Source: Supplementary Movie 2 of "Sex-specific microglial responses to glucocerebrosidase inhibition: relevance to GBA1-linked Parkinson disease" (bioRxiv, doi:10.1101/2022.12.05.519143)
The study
The authors film primary microglia from adult mice, grown on a layer of neuron-enriched cortical cells, and measure the shape and movement of each cell over time. They use this to compare microglia of both sexes and microglia given different treatments.

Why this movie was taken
It belongs to the test of the imaging method with a well-known pro-inflammatory stimulus, the bacterial endotoxin lipopolysaccharide (LPS). Two panels, labelled in the frames: left, vehicle (water); right, 10 µg/ml LPS. The microglia come from male CX3CR1+/GFP mice and express GFP constitutively (green); the neuronal layer is from wild-type mice and is not labelled. Live fluorescence time-lapse, ×20 magnification, one picture every 5 min for 2 h, from 6 to 8 h after treatment according to the text. No clock is printed; a scale bar is drawn, but its length is not given in the material available. The sex and timing come from the text on the LPS experiment, not from a label.

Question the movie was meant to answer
Do the shape and movement of microglia differ between vehicle and LPS, and if so, how?

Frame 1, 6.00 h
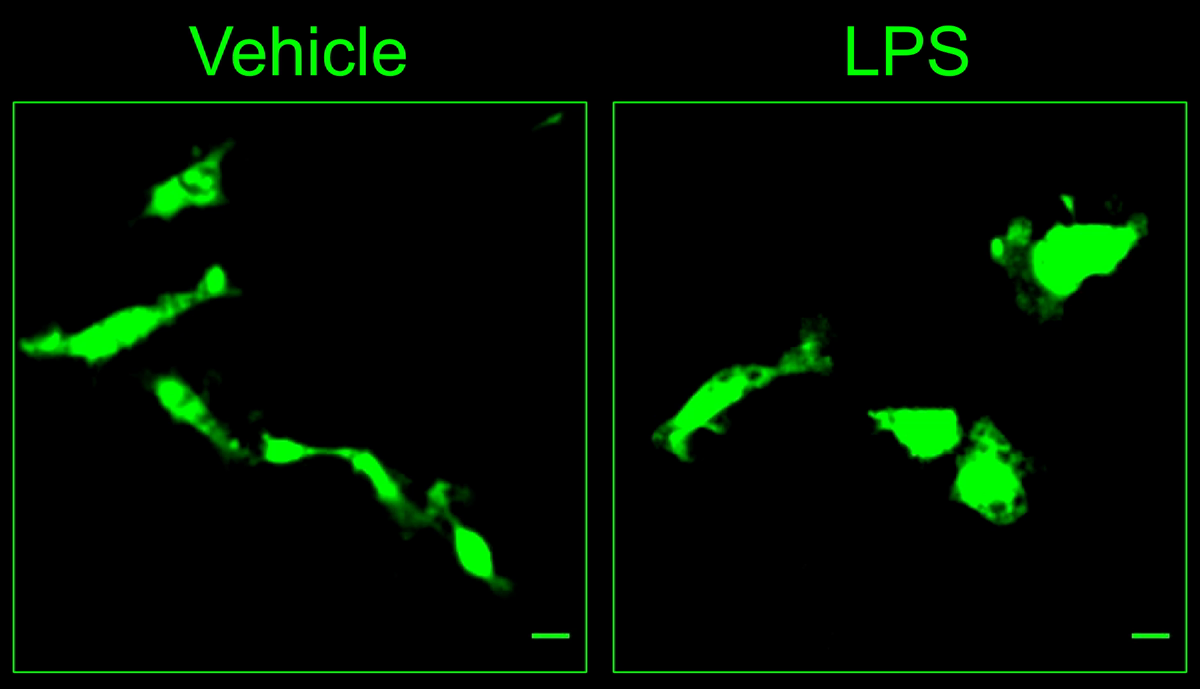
These are adult mouse microglia, the brain's resident macrophages, living on a neuron-rich layer that is present but unlabelled. GFP expressed from the CX3CR1 locus fills their cytoplasm, so it outlines each cell and reports its shape rather than its activation. Microglia normally survey their surroundings by extending and retracting actin-driven processes, and they can also crawl. LPS is known to act through TLR4 with CD14 and MD-2, driving NF-κB signalling, cytokine production and, over hours, cytoskeletal remodelling. Recording begins six hours after treatment, so it probes an established response rather than its onset.

Vehicle cells are mostly slender and polarised, with narrow bodies drawn into one or two processes; several lie nearly end to end, so their borders are uncertain. One is shorter, with GFP-free spaces that may be vacuoles or the nucleus. In LPS, three of the four main cells have broad, compact bodies, two fringed by thin, dimmer lamellae with small GFP-excluding holes, probably vacuoles or gaps in the sheet. The fourth stays elongated, with a frayed, spreading tip, so the response is not uniform. This fits an amoeboid shift, but with few cells and no pre-treatment view, it could be prior variation. Motility cannot yet be judged; saturated bodies rule out comparing GFP levels.

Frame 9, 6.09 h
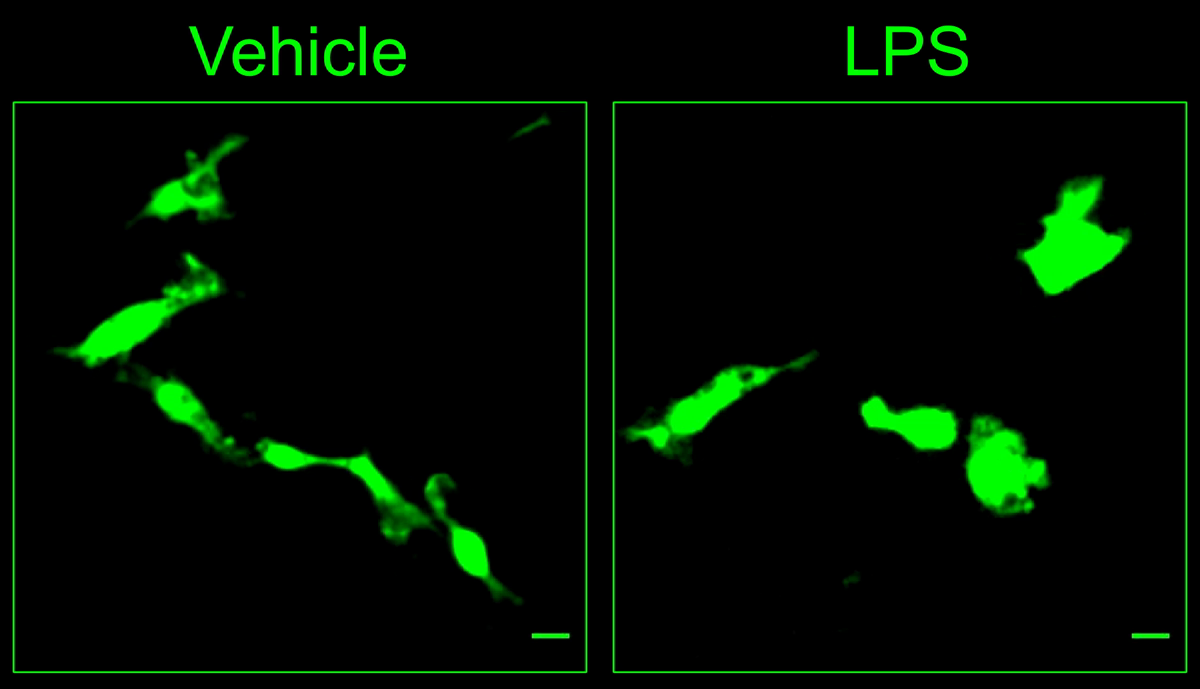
Microglia in both conditions are remodelling their edges within about five minutes while most cell bodies stay nearly in place. In LPS, the broadest cell loses the dim lamella along one flank and pushes out a thick lobe elsewhere. Its neighbour narrows its body and turns a pointed corner into a knob-ended process. The rounded cell reshapes its fringe and bulges sideways, widening the gap between the two. The elongated LPS cell thins its frayed tip and spreads a faint fringe at the opposite end, perhaps reversing polarity.

Vehicle cells are also active, mainly at process tips: one extends a process, another replaces a blunt tip with a frayed, branched one, and the lowest curls a process into a hook.

Branched actin assembly probably drives the protrusions and actomyosin contraction the withdrawals, although thin sheets could also leave focus. The compact LPS shape is therefore not a quiescent one. A single interval cannot show whether LPS changes the rate of remodelling or net migration.

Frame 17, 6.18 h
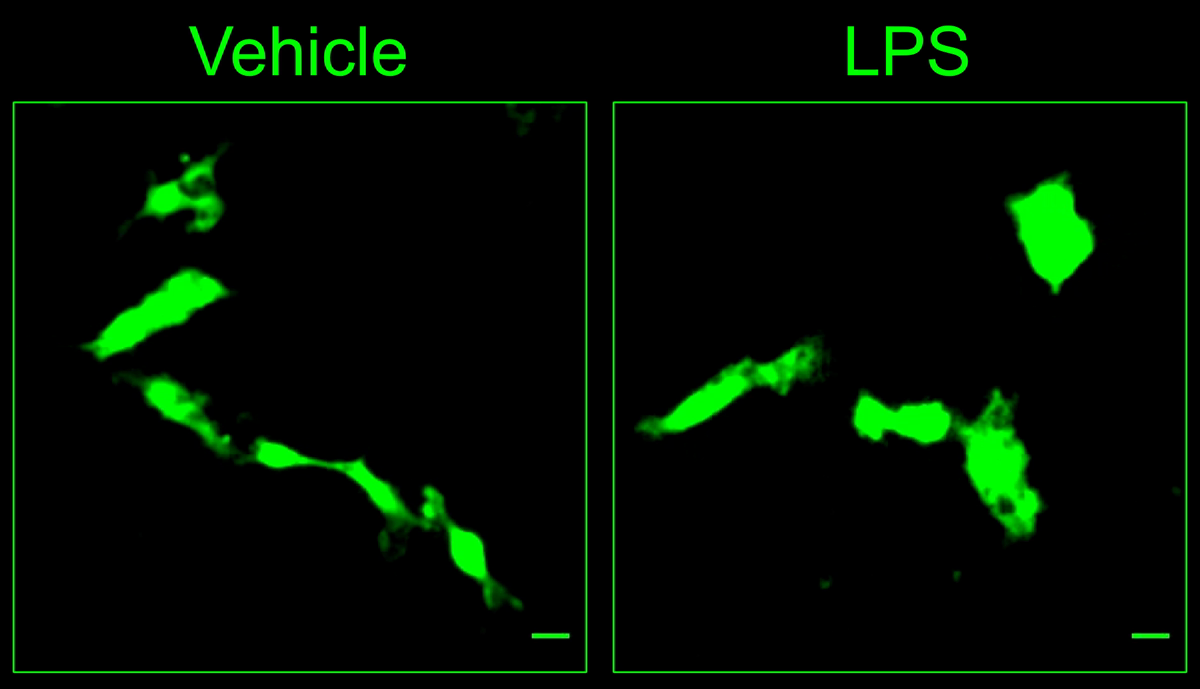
Microglia in both conditions keep reversing recent protrusions, so much of this remodelling is local exploration rather than steady migration. In LPS, the broadest cell draws in its thick lobe and becomes a compact, angular body with a small pointed tail, which suggests actomyosin contraction with one remaining attachment. The rounded cell elongates instead, spreading perforated sheets at both ends, and a faint extension now bridges the gap to its neighbour. This may be contact, but overlap is possible, and fusion or signalling cannot be inferred. The neighbour widens its knob into a broad lobe.

The elongated LPS cell re-expands its original frayed tip while its opposite fringe shrinks, so the polarity reversal I suggested earlier was not sustained.

In vehicle, one cell replaces its branched tip with a thick, blunt front while its rear withdraws, consistent with cytoplasm flowing forward and perhaps the start of a crawl. The lowest cell retracts its hook to a stub. Vigorous remodelling is therefore not unique to LPS.

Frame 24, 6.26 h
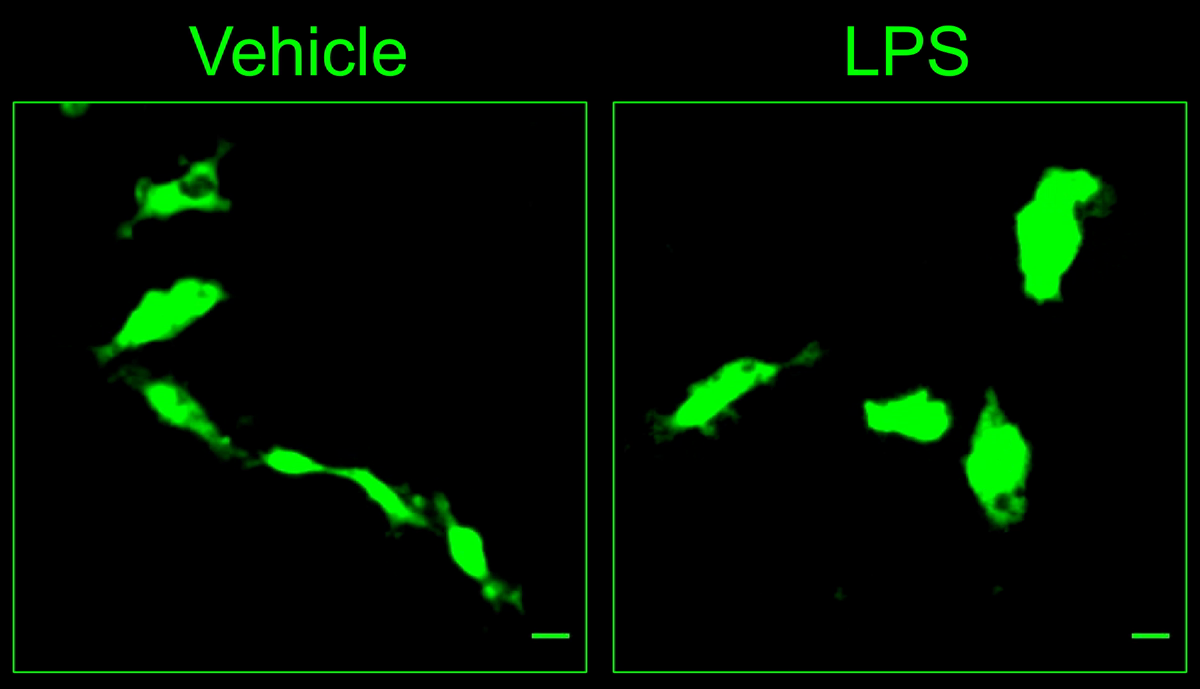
The LPS microglia change which edges they extend without clearly relocating. In the elongated cell, the frayed tip collapses to a thin stalk with a faint end while the opposite end spreads a fringe again. Its two ends have now alternated over three intervals, perhaps because they compete for a limited supply of actin regulators or membrane, though this is one cell.

The broadest LPS cell ends its compaction, pushing out a curved lobe beside a dim, perforated lamella and replacing its pointed tail with a blunt end. The neighbour pulls in its outer lobe, and the bridge to the rounded cell is gone, so any contact was brief and stable fusion is unlikely. The rounded cell tapers one sheet and shortens the other, but keeps a hole there, perhaps a vacuole.

In vehicle, the blunt-fronted cell withdraws and narrows its rear without advancing its front, which weakens my suggestion of a crawl. Its companions mainly reshape their tips.

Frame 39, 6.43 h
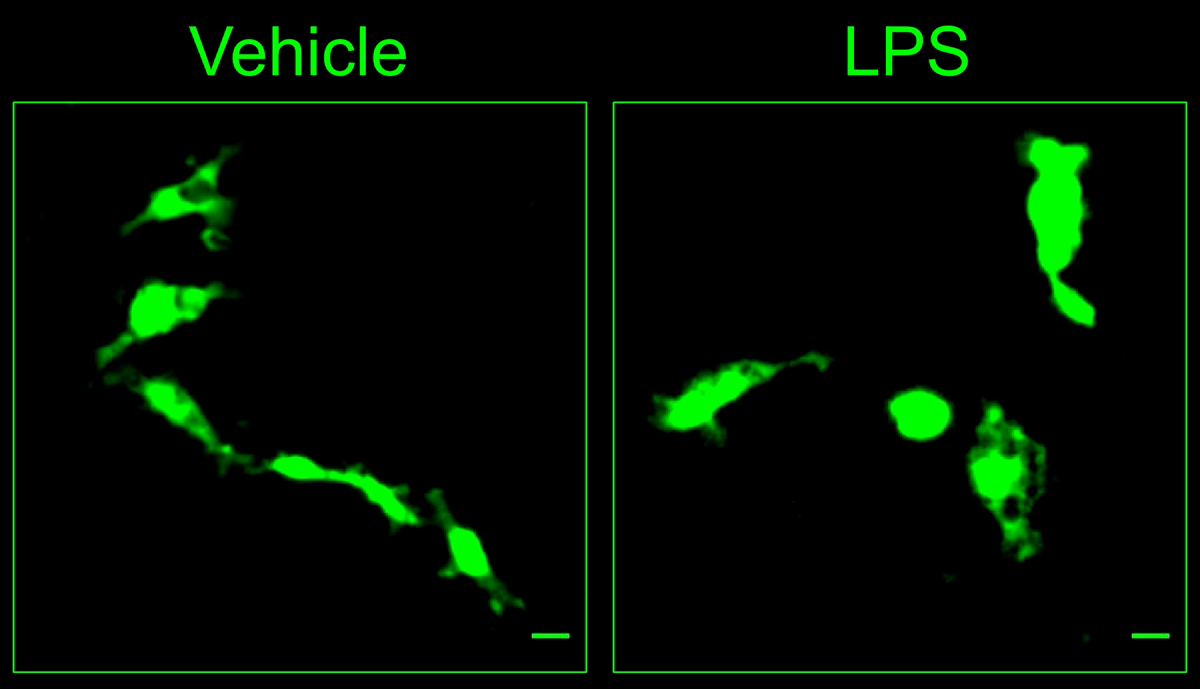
The broadest LPS microglion begins to advance as a whole: its body moves about three-quarters of a scale-bar length in five minutes while its front reaches about one scale-bar length further. It does this by spreading sheets at both ends and then stretching into a narrow body with a flared front and a rear lobe on a thin neck, which fits front protrusion outpacing release of the rear.

The other LPS cells stay near their places and diverge in shape, so the treated cells take up no single fixed amoeboid form. The neighbour draws in its outer lobe and rounds up, suggesting cortical actomyosin contraction. The rounded cell does the opposite, mostly in the last five minutes: its body shrinks to a small core within a lacy sheet. Many of its GFP-free holes are new and could be macropinosomes or gaps in thin cytoplasm, but the largest lies at the pole that has held one since the start; injury cannot be excluded. The elongated cell shifts its fringe to one flank, then back to the end.

In vehicle, the blunt-fronted cell rounds its body and thins its front, so the crawl I suggested did not develop. The uppermost cell extends a ring-ended process, perhaps a ruffle or phagocytic cup, though no target is visible.

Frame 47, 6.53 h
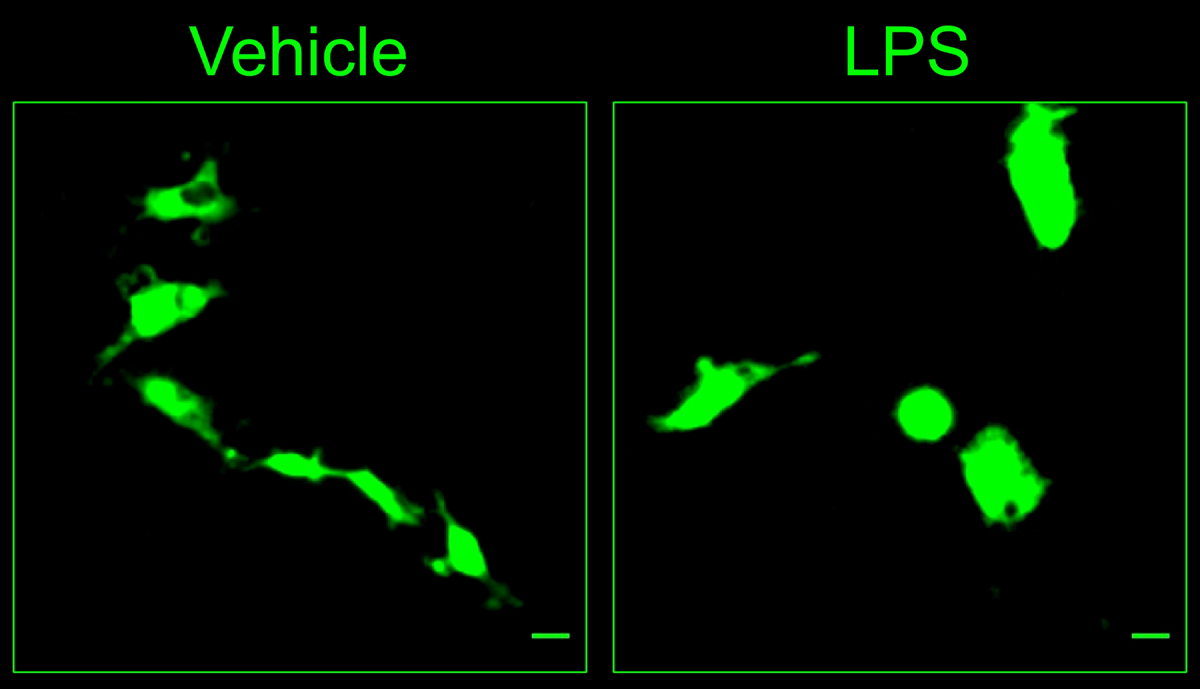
The broadest LPS microglion continues its advance in the same direction: its body moves most of another scale-bar length, about one and a half in fifteen minutes, and its front reaches the field edge. Its rear lobe and neck are gone and the back is smoothly rounded. Front adhesion with rear actomyosin contraction probably drew that lobe's cytoplasm into the body, although shedding of the lobe cannot be excluded. Two advances within fifteen minutes favour crawling over mere reshaping, but the front may now be cropped.

The lacy LPS cell refills into a compact body, so its perforated state was reversible and lasting injury is less likely. The small holes probably closed as thin sheets retracted and cytoplasm thickened, but the large space at one pole remains where it has been since the start, more like a lasting vacuole than a passing gap. Its neighbour becomes almost circular, consistent with high cortical tension, though weak adhesion or early death could look similar.

In vehicle, the uppermost cell withdraws a process and its ring fades, while the cell below forms small edge loops. These may be ruffles or macropinocytic cups, but uptake is not shown.

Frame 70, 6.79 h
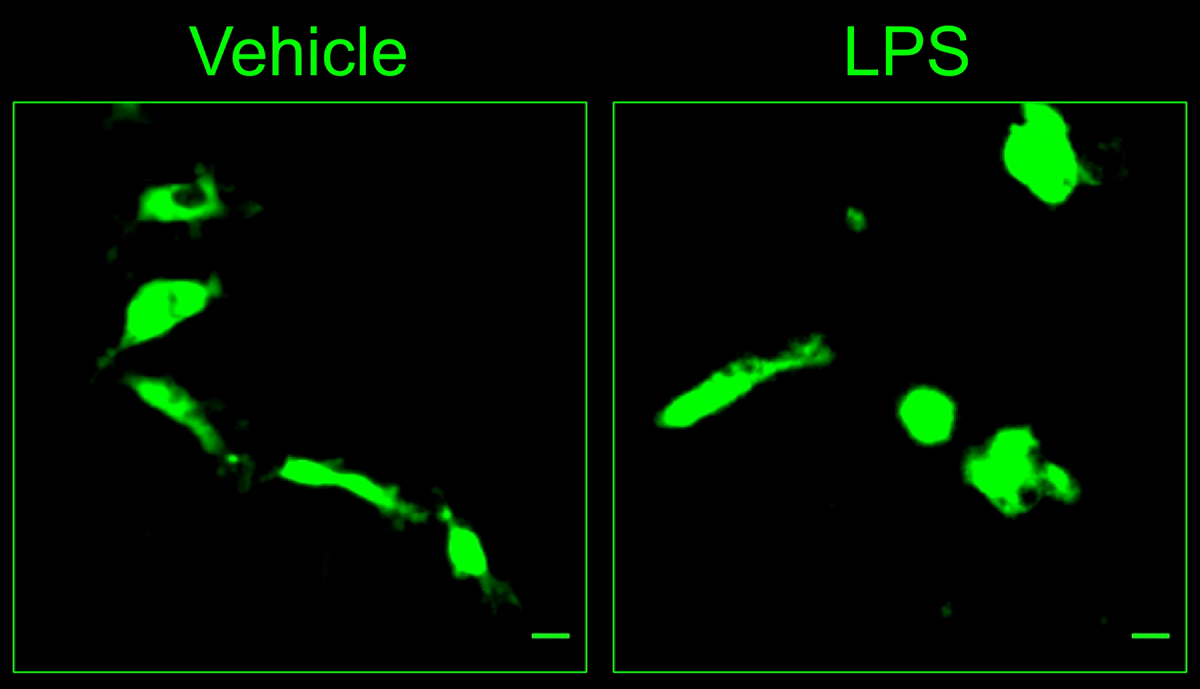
The broadest LPS microglion is testing several directions while shifting its body. It first pulls its front back from the field edge and pushes out a side lobe and a rear lobe on a thin neck. Within five minutes it loses both and re-advances, its rear now closer to that edge. Repeated lobe loss fits retraction. A small GFP-positive fragment appears in the last five minutes, but about five scale-bar lengths from the cell body, so nothing ties it to the lost lobe, although shedding is not excluded.

The elongated LPS cell blunts its rear and broadens its original tip, so its polarity is steadier than before. The formerly lacy cell stays compact, then sends out two lobes, supporting viability. Its neighbour remains nearly round and in place, consistent with sustained cortical tension, weak adhesion or declining health.

In vehicle, the link between the two middle bodies thickens into a continuous rod. They may be one cell redistributing cytoplasm or two overlapping cells; fusion is not shown. The cell with edge loops loses them and smooths, as expected of transient ruffles, while the lowest cell briefly extends a bulb.

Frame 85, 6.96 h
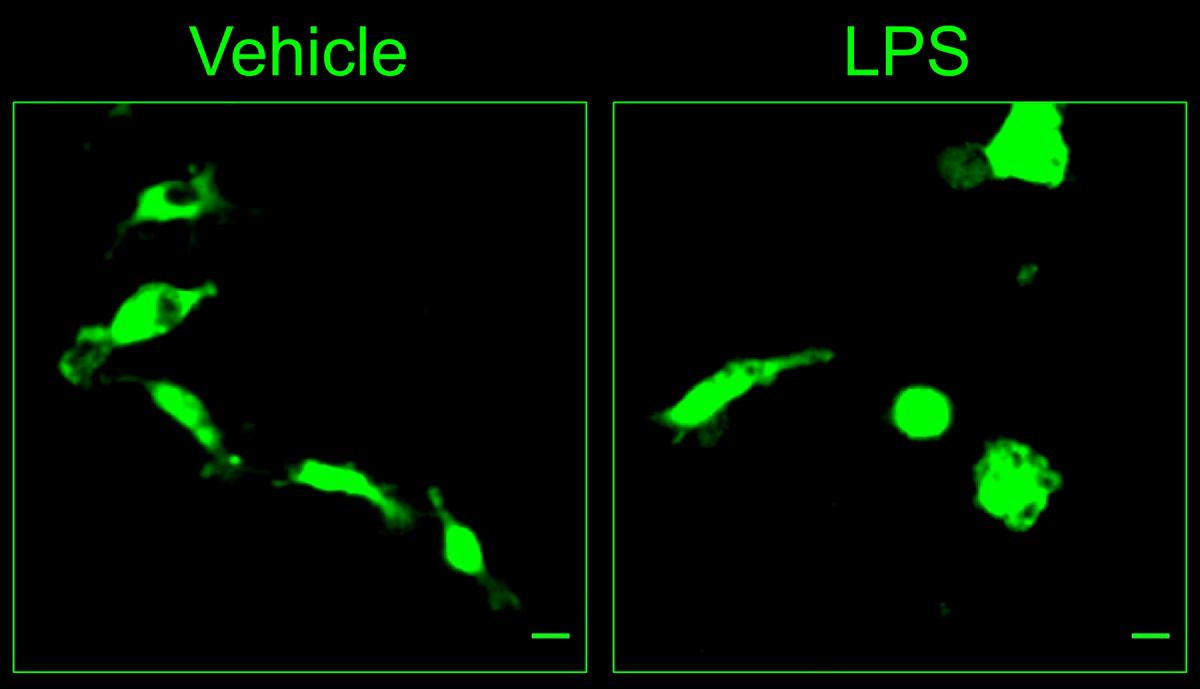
The LPS microglia keep cycling between smooth, contracted edges and thin, perforated ones. The formerly lacy cell withdraws both lobes within five minutes, then reopens a ruffled rim with small GFP-free holes, perhaps macropinosomes or gaps between ruffles. Its round neighbour pushes out a short point and rounds up again, making early death less likely. The broadest cell makes and loses a necked knob, then turns angular beside a dim, rounded patch on the opposite flank. That could be a thin lamella or bleb, or a separate body it is touching.

The elongated cell thins its tip and refringes its rear, so my "steadier polarity" was premature. The GFP-positive fragment crosses about two and a half scale-bar lengths every five minutes, far faster than any cell body here. This fits free drift, so where it was first seen says little about its origin.

In vehicle, the second cell from the top inflates a thin process into a looped lobe, perhaps a ruffle or phagocytic cup, without visible cargo. The narrow slit in its body widens into a dim space, perhaps a vacuole or a thinned region. The rod shortens into one main body, drawing its rear forward while its front holds, which favours a single cell redistributing its cytoplasm.

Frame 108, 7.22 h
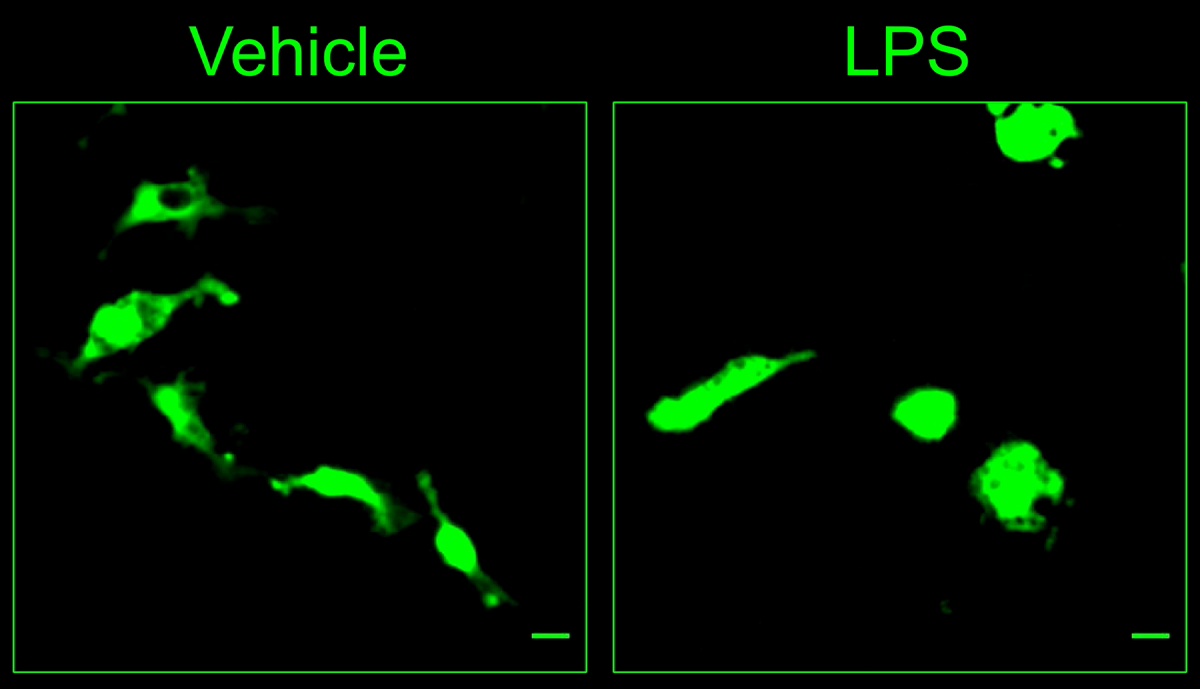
The elongated LPS microglia moves its protrusive activity along the cell rather than committing to a front. Its thin tip first flares into a cup-like bulb, probably a ruffle, as the rear fringe withdraws. Within five minutes the tip narrows while a finger and a looped sheet emerge from its flanks. Both then retract, leaving a smoother body with a thickened rear, consistent with short-lived actin assembly followed by cortical contraction.

The broadest LPS cell replaces its dim patch with a short finger, favouring a lamella or bleb over a separate body. It then loses the finger and moves further out of view. The nearly circular cell turns blunt and angular over the last two frames, so its tension is no longer uniform. The formerly lacy cell smooths, then becomes perforated and notched, with faint specks nearby that could be retraction remnants or fine processes.

In vehicle, the second cell collapses its looped lobe while lengthening its opposite process into a bent, knobbed tip. The uppermost cell keeps its large GFP-free space as its process extends and thins; since untagged GFP usually enters nuclei, that space is probably a vacuole.

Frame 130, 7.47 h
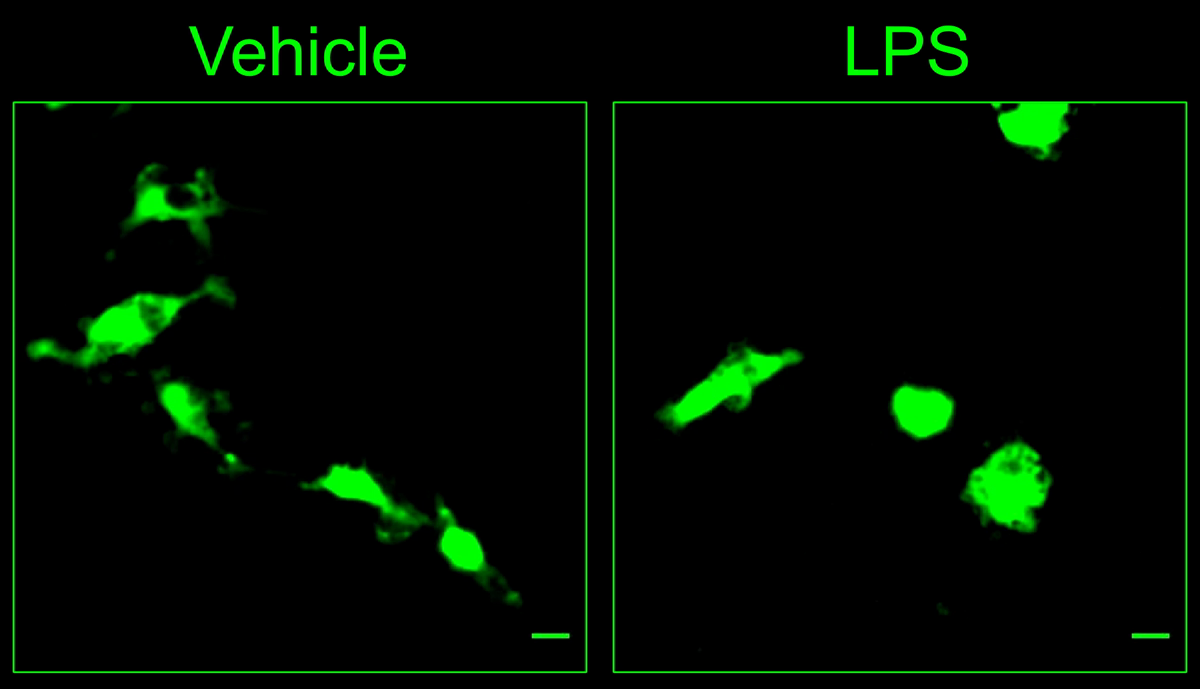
The vehicle microglia now show the most sustained change: the second cell from the top keeps lengthening the process opposite its former knobbed tip, and ends with a bulbous tip while its body stays put. Directed outgrowth without crawling suits surveillance, although no target is visible. The cell that was the rod draws its rear forward by about three-quarters of a scale-bar length while its front barely moves, so it thickens mainly by gathering itself in. The lowest cell shortens its upper process and rounds its body, probably by drawing cytoplasm back in. The uppermost keeps its large GFP-free space while extending new arms.

The three LPS cells still fully in view rework their outlines no faster than the vehicle cells here: edges shift on average by just under a tenth of a scale-bar length per five minutes in both. The elongated cell swells its front as its rear narrows, suggesting cytoplasm was pushed forward, then evens out, frays its rear and ruffles both flanks. The broadest cell throws out lobes on both flanks and withdraws them within five minutes, leaving a small stalk and then a thin sheet at its rear. The lacy cell extends a necked lobe, smooths, then perforates again. The round cell alternates between round and angular almost in place, so its cortex is active but produces little travel.

